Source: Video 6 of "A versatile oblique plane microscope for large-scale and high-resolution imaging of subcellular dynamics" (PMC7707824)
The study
The authors build a single-objective light-sheet (oblique plane) microscope and test it on many living and fixed samples, including encounters between immune cells and cancer cells.

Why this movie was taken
Contacts between natural killer (NK) cells and their targets are random and often short lived, and have mostly been studied on ligand-coated surfaces; here two real cell types are filmed together. Human NK-92 cells express LifeAct-mScarlet, which labels filamentous actin (orange). Human K562 leukemia cells, the targets, express Lck-mVenus, which labels the plasma membrane (cyan). The cells were mixed 1:1, seeded on uncoated glass and imaged at 37°C within 45 min of mixing. Left panel: K562 membrane; middle: NK-92 actin; right: overlay. The matching figure shows deconvolved maximum intensity projections of volumes; the movie is probably the same. One volume every 11.33 s; the printed clock (min:s) runs from 00:00 to 18:53. Scale bar 10 µm.

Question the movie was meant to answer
How do the actin of the NK cell and the plasma membrane of the target cell behave over time when the two cell types are together?

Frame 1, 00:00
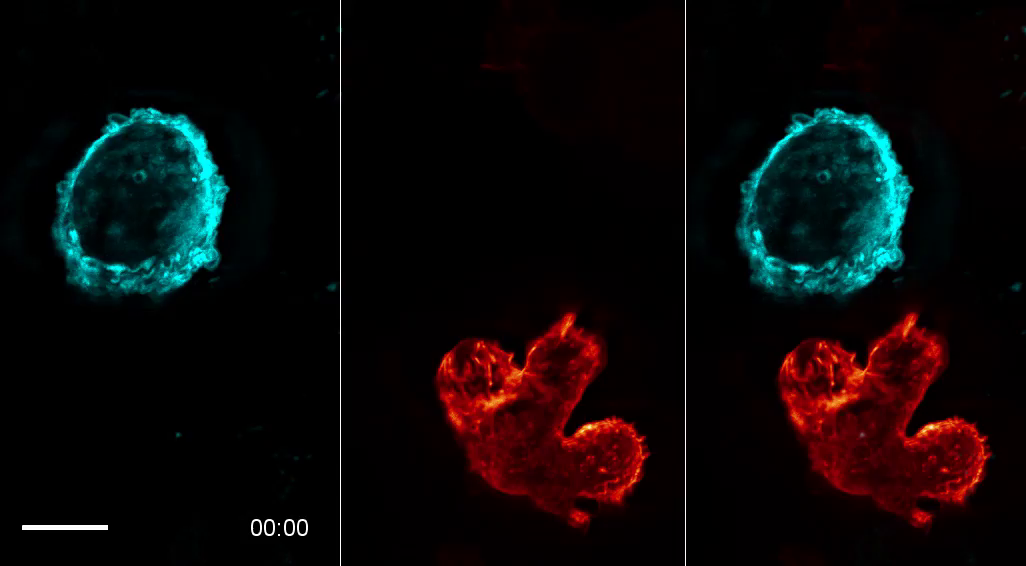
Two human cell types share the glass here: an NK killer and the leukemia cell it could attack. K562 cells carry almost no MHC class I, so they give NK cells little inhibitory signal and are classic targets. In other work, an NK cell that touches such a target adheres through integrins such as LFA-1, builds F-actin at the contact, and may move lytic granules there to release perforin and granzymes. Granules and killing are not labelled in this movie; it can show whether and how the NK cell's actin reaches the target, and how the target's membrane responds.

At this moment the brightly labelled NK cell has not met its target: a gap of roughly 5 µm separates them in projection. The K562 cell is rounded and intact, its Lck-mVenus membrane thrown into folds and small ruffles, a surface reserve that could be pulled or flattened. It may not be untouched, because much dimmer NK cells lie within about 1 µm of its far shoulder in projection. The bright NK-92 actin forms three lobes, probably one highly polarized cell, although tightly apposed NK cells cannot be excluded, since NK-92 cells tend to clump. LifeAct marks a cortex with ridges, short spikes and dense bundles where lobes join. Two lobes extend toward the K562 cell, one tipped by an F-actin-rich protrusion, consistent with exploratory motility; directed sensing of the target is not established.

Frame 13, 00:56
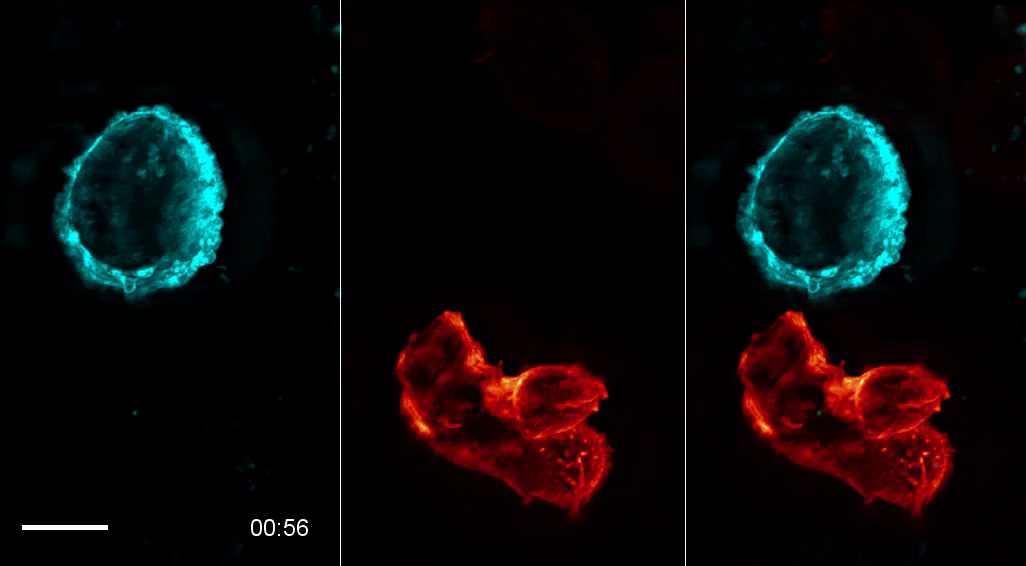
The NK actin is remodelling within tens of seconds, and the lobe that leads toward the target has changed. The lobe that pointed at the K562 cell loses its F-actin-rich spike and swings back, away from the target, by about 9 µm at its tip, folding against the rear lobe. The neighbouring lobe ruffles first, then, mostly in the last 20–25 s, pushes an F-actin-edged protrusion about 3–4 µm toward the target, narrowing the gap to roughly 2 µm.

Branched actin assembly probably drives this advance, while myosin contraction may help swing the other lobe; neither is labelled. Dense F-actin persists at the neck between these lobes, where it could act as a mechanical hinge. Their opposite movements, and the now complete actin outline of the folded lobe, make two adherent NK cells more plausible, though one folded cell remains possible.

The K562 cell keeps shuffling its surface folds, including a small membrane loop facing the bright NK cell. With a gap still open on that side, this is probably its own ruffling, although dim NK neighbours beside its far shoulder mean it is not a fully isolated cell. Random exploration explains the approach as well as target sensing does.

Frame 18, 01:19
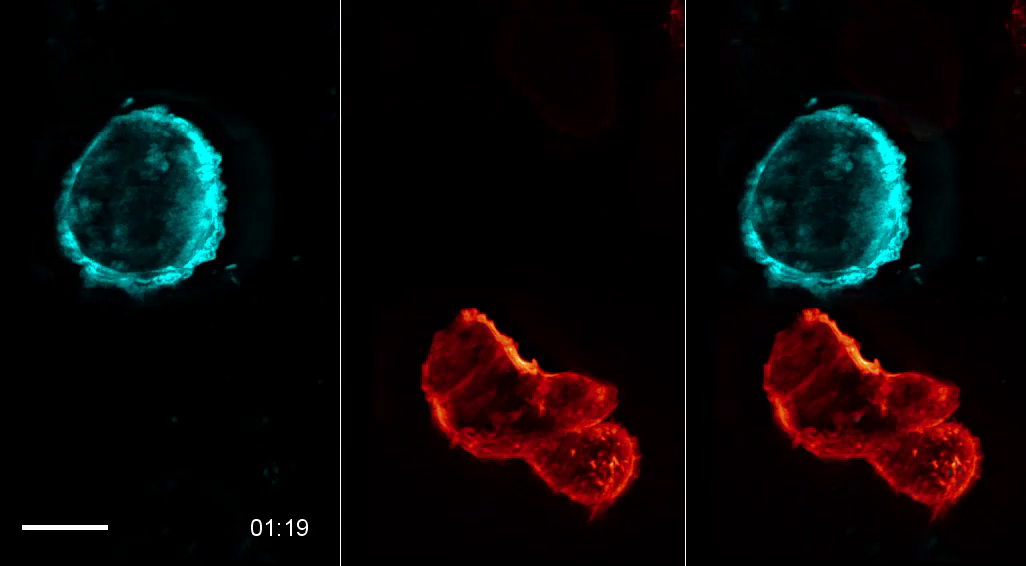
The NK actin is consolidating and moving as one unit, but past the target rather than onto it. All lobes shift about 3 µm sideways in 23 s, while the K562 cell stays put, so this is not stage drift. Crawling is likely, although passive sliding of a loosely attached cell on uncoated glass is possible.

The dense F-actin neck shrinks to a band and then largely fades, the folded lobe shortens and merges more smoothly with the body, and an F-actin ridge strengthens along the lead lobe's flank. Local disassembly with new assembly or flow into that cortex could explain this. The loss of the neck and of the folded lobe's closed outline weakens my hinge and two-cell readings; one reshaping cell is now somewhat more plausible.

The lead tip dips back slightly and then recovers, leaving a gap of about 1–2 µm. The K562 membrane loop disappears while neighbouring folds rearrange, still without visible contact, supporting spontaneous ruffling.

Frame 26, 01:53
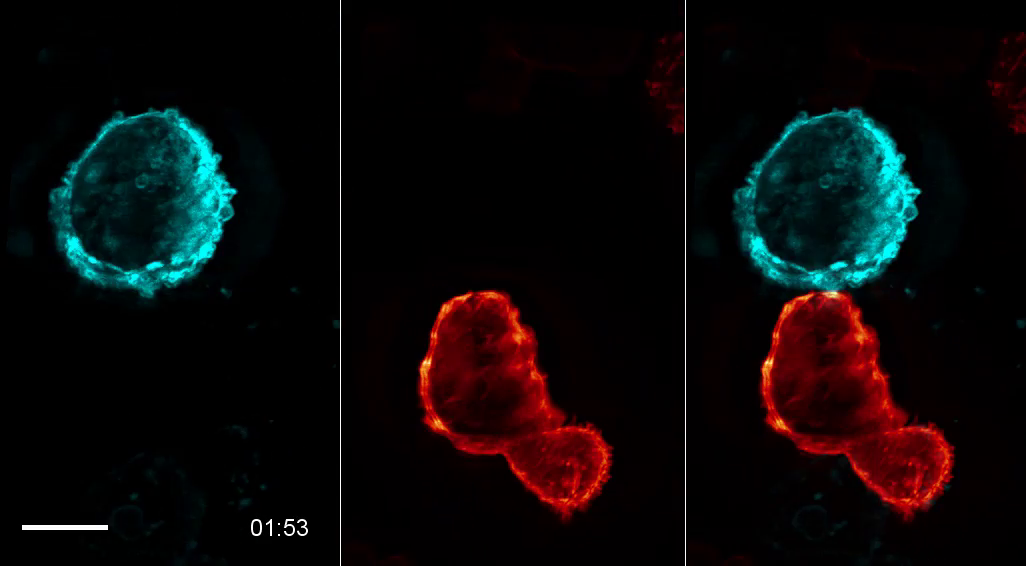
The NK cell has now reached its target: at about 01:30 the lead lobe surges about 3 µm in some 11 s and its F-actin edge meets, and slightly overlaps, the K562 membrane. In projection this could still be one cell passing above the other, but the tip then stops, recoils by up to 1 µm and broadens into a blunt front. That fits a first adhesion, probably through integrins. F-actin lines this front without exceeding the flanks, so there is no clear synapse yet. Contact also revises my "past the target" reading; the sideways shift preceded an approach.

Meanwhile the folded lobe is absorbed into the body, the flank ridge disperses into ruffles, and the opposite cortex brightens. These two lobes thus look like one cell. The rear lobe, drawn about 3 µm along, stays set off by a narrow waist, so it may be a trailing uropod or an attached second cell.

A second, weakly labelled NK cell also extends a lobe to the opposite pole of the K562 cell by 01:53, so the target may soon be held from two sides. The K562 cell is not visibly indented. Its surface becomes more knobbly in several places, which suggests continued spontaneous ruffling or blebbing, though the second NK cell could contribute at the far pole.

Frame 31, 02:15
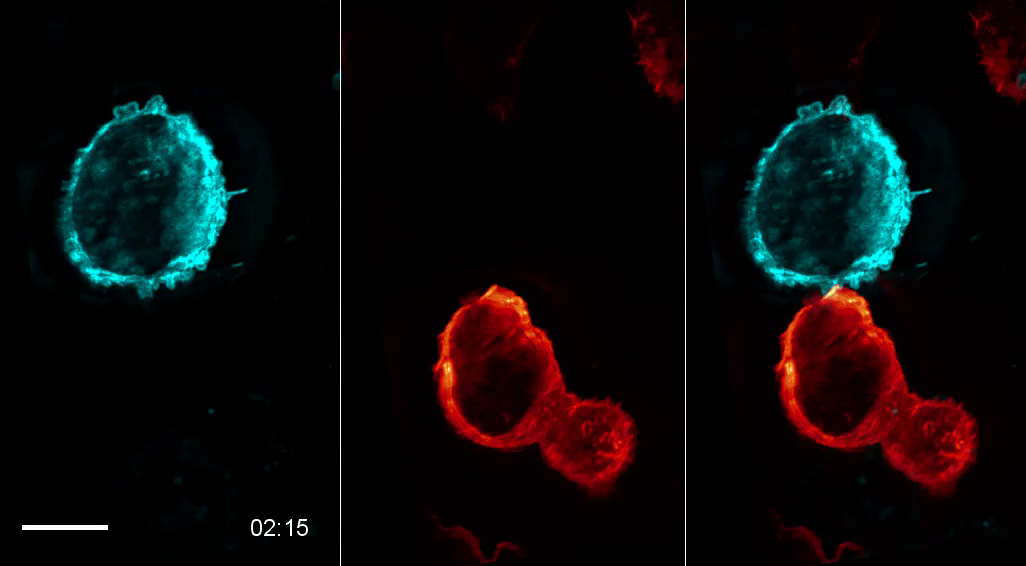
The NK cell keeps hold of its target but by a smaller, F-actin-richer contact. Its blunt front first recoils about half a micrometre and narrows to a point while F-actin brightens along the adjoining flank. Within the next 11 s, LifeAct concentrates into a cap a few micrometres wide, brightest where it meets the K562 membrane. Local actin assembly behind adhesion receptors probably builds it, but an early synapse and a renewed protrusion look alike here.

The NK body and rear lobe shift sideways by 2–3 µm while the tip stays on nearly the same patch of target, which supports real anchoring. The waist widens and its actin runs more continuously into the rear lobe, making a uropod somewhat more plausible.

A small K562 membrane knob bridges the contact, perhaps pulled out during the recoil. Blebs also rise at the far pole, and these are not contact-free: the weakly labelled second NK cell now reaches them with a tip whose F-actin is brightest over the blebs. Both NK cells thus touch the target through a narrow, actin-rich tip. Only the thin process about 2–3 µm long on one flank lies away from both, so intrinsic surface activity and local contact may each contribute.

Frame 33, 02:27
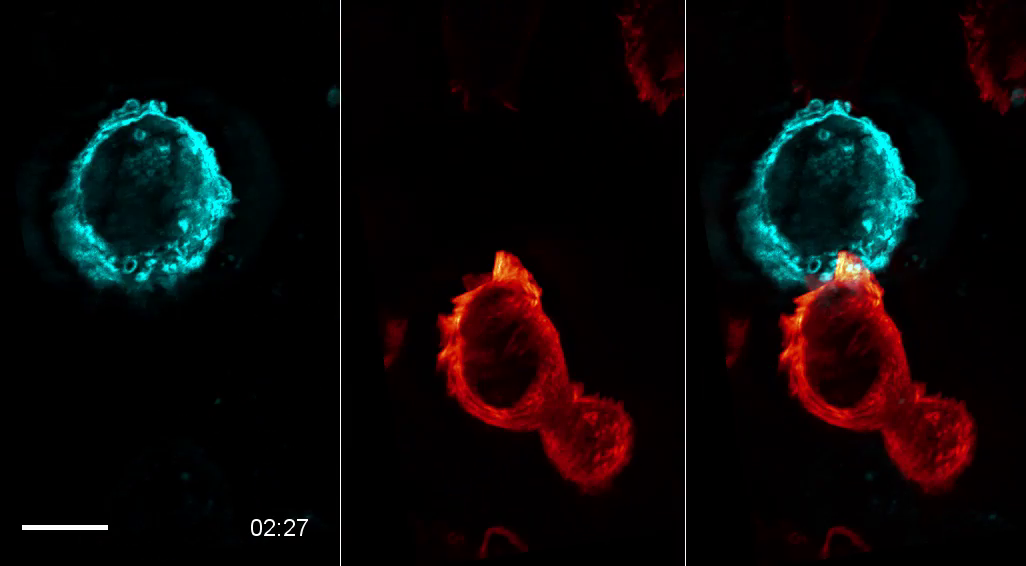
The NK cell is pushing a stiff-looking actin wedge onto or over its target. In one volume interval the cap at the contact becomes a protrusion that reaches about 4 µm farther, overlapping the K562 rim, with LifeAct streaks aligned along its length. Bundled or branched actin polymerization probably drives it. The earlier cap now looks more like the start of this protrusion than a settled synapse. Overlap in projection cannot show whether it indents the target or slides over it, and widespread changes in both cells' rims leave room for an altered view of the volume.

The NK body follows by about 2 µm while the rear lobe hardly moves, suggesting traction from the front against a tethered rear, whether uropod or second cell. Sheet-like ruffles also appear on the NK flank, so actin activity is not confined to the contact.

The K562 membrane shows a broader, folded rim and small ring-like profiles, probably blebs or folds, near the wedge. Similar changes elsewhere need not be spontaneous, because the second NK cell now touches the far pole with two small F-actin-rich prongs; the thin flank process is no longer visible.

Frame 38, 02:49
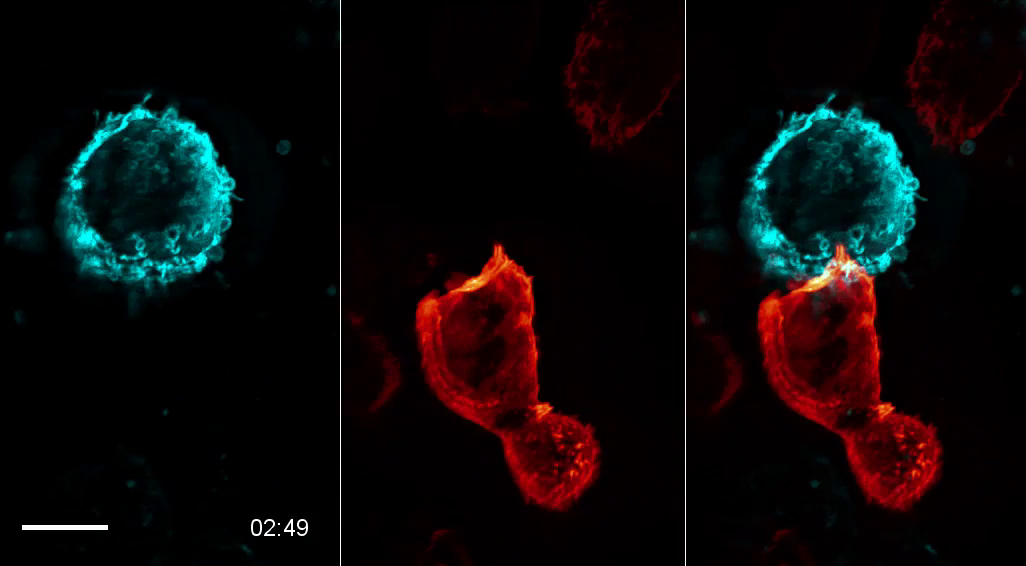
The NK cell now behaves like a body tethered to its target by its tip, and the contact bears load. The tip stays on nearly the same patch of K562 membrane, while the body swings sideways by about 3 µm and the rear lobe by about 4 µm, stretching the whole. A bright neighbouring NK cell and a loose membrane particle also shift the same way by several micrometres as the K562 cell holds still. Passive drift of weakly attached cells is thus likely, and my traction and crawling readings weaken. The dim second NK cell keeps its F-actin-dotted edge on the far pole and moves little, so it too seems anchored.

Under this pull the wedge narrows to a spike. LifeAct strengthens along the adjoining edge while the flank's ruffles collapse into a smooth cortex. Tension and local assembly could both do this; a mature synapse is not evident. The waist thins in actin except for a small bright patch at one side, consistent with a stretched neck or a cell–cell junction.

The K562 cell stays round, with more ring-like blebs or folds near the contact and elsewhere. Faint membrane strands over the NK front could be pulled out or simply overlap.

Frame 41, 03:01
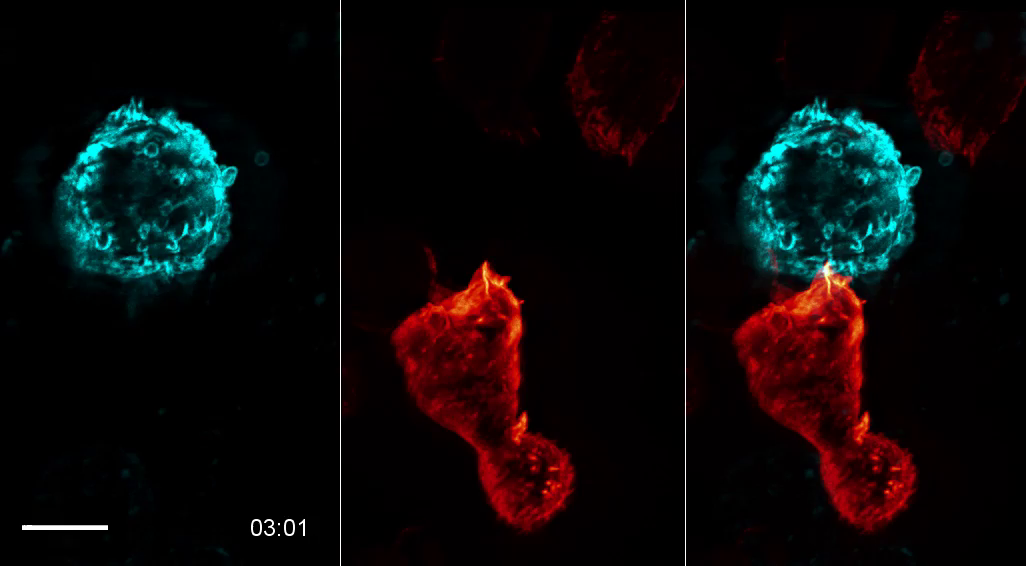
The NK cell is losing ground at its target while still holding on. Its tip slides about 2.5 µm back and sideways, so overlap with the K562 rim falls from roughly 4 µm to 1–2 µm. The body, rear lobe and a loose membrane particle also move sideways by 2–4 µm while the K562 cell stays put. Passive drift is therefore probably still dragging on a weak adhesion, though active retraction would look similar. I called the contact load-bearing; now it appears to slip under that load.

The dim second NK cell gains ground at the same time: its F-actin-dotted front now overlaps the opposite side of the target by about 3 µm.

In the first NK cell, LifeAct condenses into a single streak within the spike and spreads over adjacent ruffles, suggesting bundled filaments along the tether rather than a broad synapse. The flank ridge gives way to a textured surface with a small actin ring, perhaps a ruffle or endocytic cup. The bright waist patch lengthens into a spike, leaving the rear lobe's identity open.

The K562 rim shows no dent where the wedge lay, favouring sliding over the surface to indentation. A larger bleb-like loop swells on its flank, away from both contacts, consistent with spontaneous blebbing.

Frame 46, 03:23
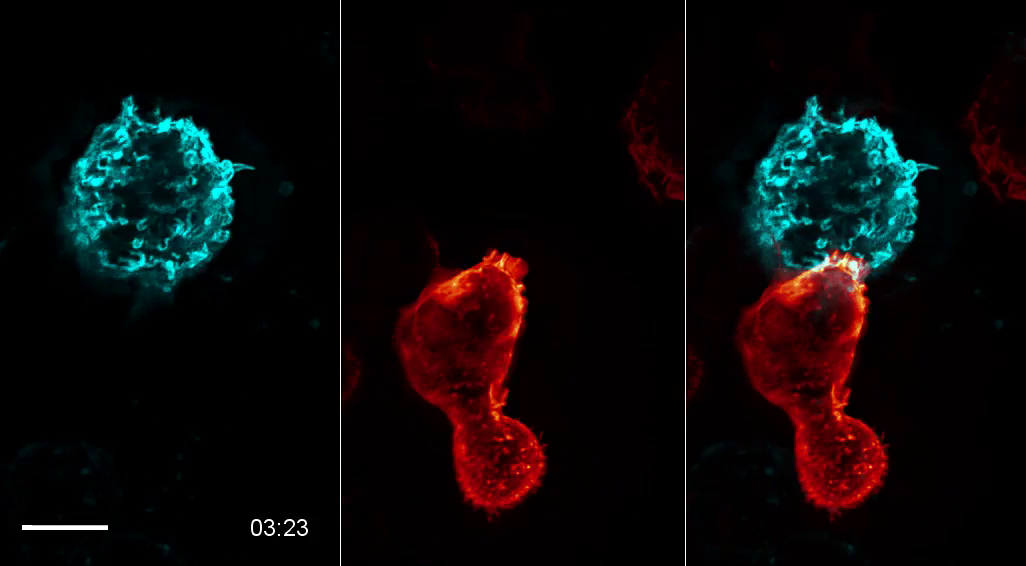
The NK cell is regaining ground and converting its single-spike tether into a broader contact. Its tip first advances about 2.5 µm over the K562 rim while the rear lobe follows by a similar distance. The tip then recoils about 1 µm as the front spreads to roughly 5 µm, bearing several short F-actin fingers and a blunt lobe. New adhesions probably let branched actin widen the contact. The fingers look more like active probing than a settled synapse, and spreading over the target remains indistinguishable from overlap in projection.

The rear lobe then swings about 3 µm sideways, back into line behind the contact. A neighbouring NK cell and the loose membrane particle move in a different, partly opposite direction, so shared passive drift no longer explains this cell's motion; active pulling or elastic recoil is likelier, though local flow could vary. The spiky waist persists.

The K562 cell stays put and round. Its flank bleb gives way to a thin process about 3 µm long, and folds multiply across its surface. At the far pole short membrane processes begin to rise where the second NK cell keeps its F-actin-edged front, so that activity may be contact-linked too.

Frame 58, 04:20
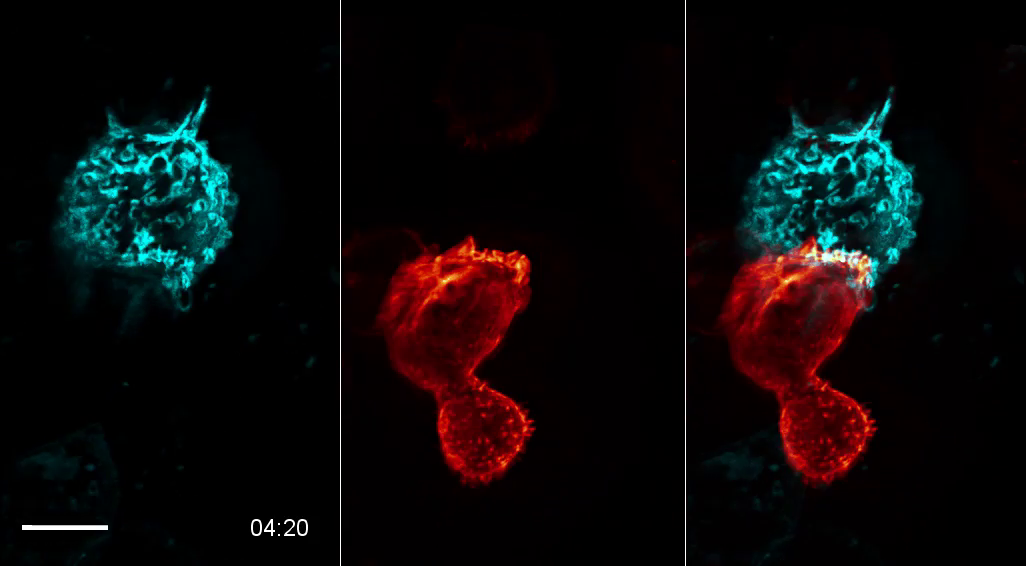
The NK cell is turning its narrow foothold into a broad interface, the most synapse-like arrangement so far. Its F-actin front spreads progressively from about 5 to 9 µm along the target, while the ridge on its free flank fades. Actin is probably reassembling at new adhesions, although rotation of the cell could add to the effect. The shoulder swings up against the K562 cell, bearing oblique F-actin ridges, and a small bulge beside the contact subsides. The rear lobe moves about 4 µm, shortening the whole, while its waist narrows; forward pulling fits, but its identity stays open.

The K562 rim now flattens along this interface, the first convincing sign that the target is deformed here. A membrane loop also extends over the NK flank, by protrusion or pulling. The target is being remodelled at both ends: the dim second NK cell has spread into a blunt front on the opposite pole, its F-actin concentrated along the edge facing the K562 cell, whose rim there is flattened too. K562 processes, one reaching about 5 µm, grow along both flanks of that NK cell. Processes framing each killer suggest a contact response, by active wrapping or by adhesion and traction, rather than free protrusion. Delivery of a lethal hit is not shown.

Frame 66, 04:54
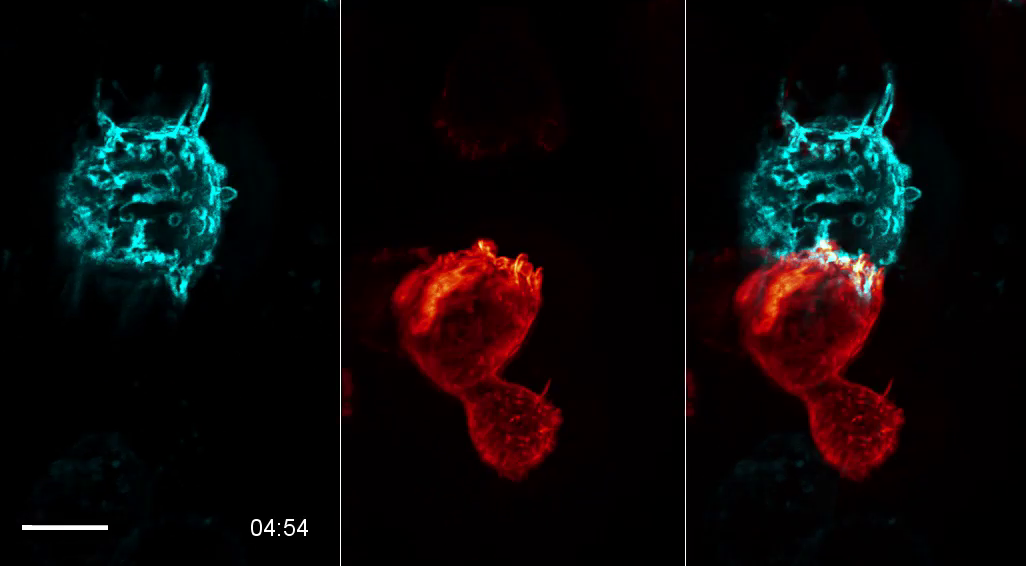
The NK cell keeps its broad grip on the target but reorganises the actin behind it. Over about 30 s, the oblique shoulder ridges condense into one thick F-actin band, roughly 7–8 µm long and running back from near the interface. The nearly continuous bright front breaks into a central patch and several fingers at one corner. Actin flowing rearward and bundling by myosin is a likely cause, though new assembly or cell rotation would look similar. The patchy front makes a settled synapse less convincing than I suggested at 04:20.

The rear lobe swings sideways by about 3 µm while the front stays in place, so the contact still anchors the cell. The waist keeps its width of 5–6 µm and looks smoother, which does not settle one cell against two.

The K562 cell loses many ring-like profiles, its sides straighten, and broader folds appear; stretching between its two NK contacts or cortical tension is a possible cause. Its membrane loop narrows into a pointed tongue among the NK fingers, suggesting pulling, but transfer is not shown. On the opposite pole its processes lengthen to about 6 µm along the second NK cell, whose front carries a row of F-actin patches against the target. A new flank bleb is the only clear activity away from both contacts.

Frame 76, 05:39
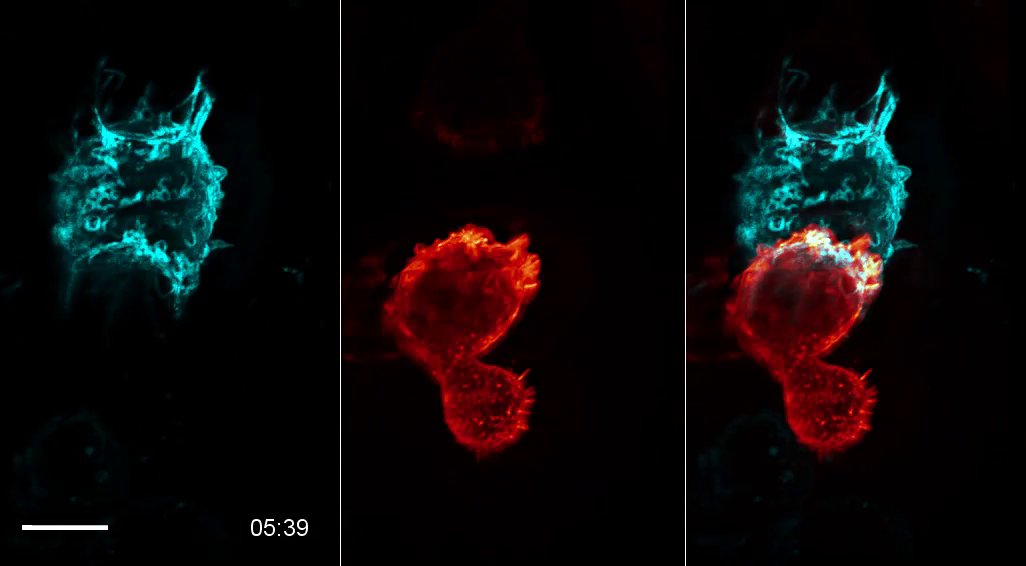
The NK cell is now pressing a broad, rounded front into its target. The F-actin band behind the interface shrinks to a patch within about 11 s, then disperses, leaving an F-actin-poor centre inside a brighter rim while the interface stays rich in F-actin. Depolymerization plus assembly or flow to the edge could explain this, but a rounded body whose cortex is seen edge-on would look the same. It should not be read as lytic clearance: NK-92 cells in other work secrete granules through submicrometre gaps in an otherwise continuous synaptic actin network (PMC3172191), so an actin-rich interface neither shows nor excludes secretion.

The K562 rim turns from flat to concave as the NK front advances about 2 µm, most clearly in the last interval. That supports true indentation, with membrane draped along the NK cell. The rear lobe, studded with F-actin puncta and spikes, follows by 3–4 µm, consistent with forward pulling.

The opposite edge of the target is concave as well, cupping the dim second NK cell. LifeAct lines that cell's edge exactly where it meets the K562 membrane, and K562 processes run up both of its flanks. Two NK cells are therefore probably gripping one target from opposite poles.

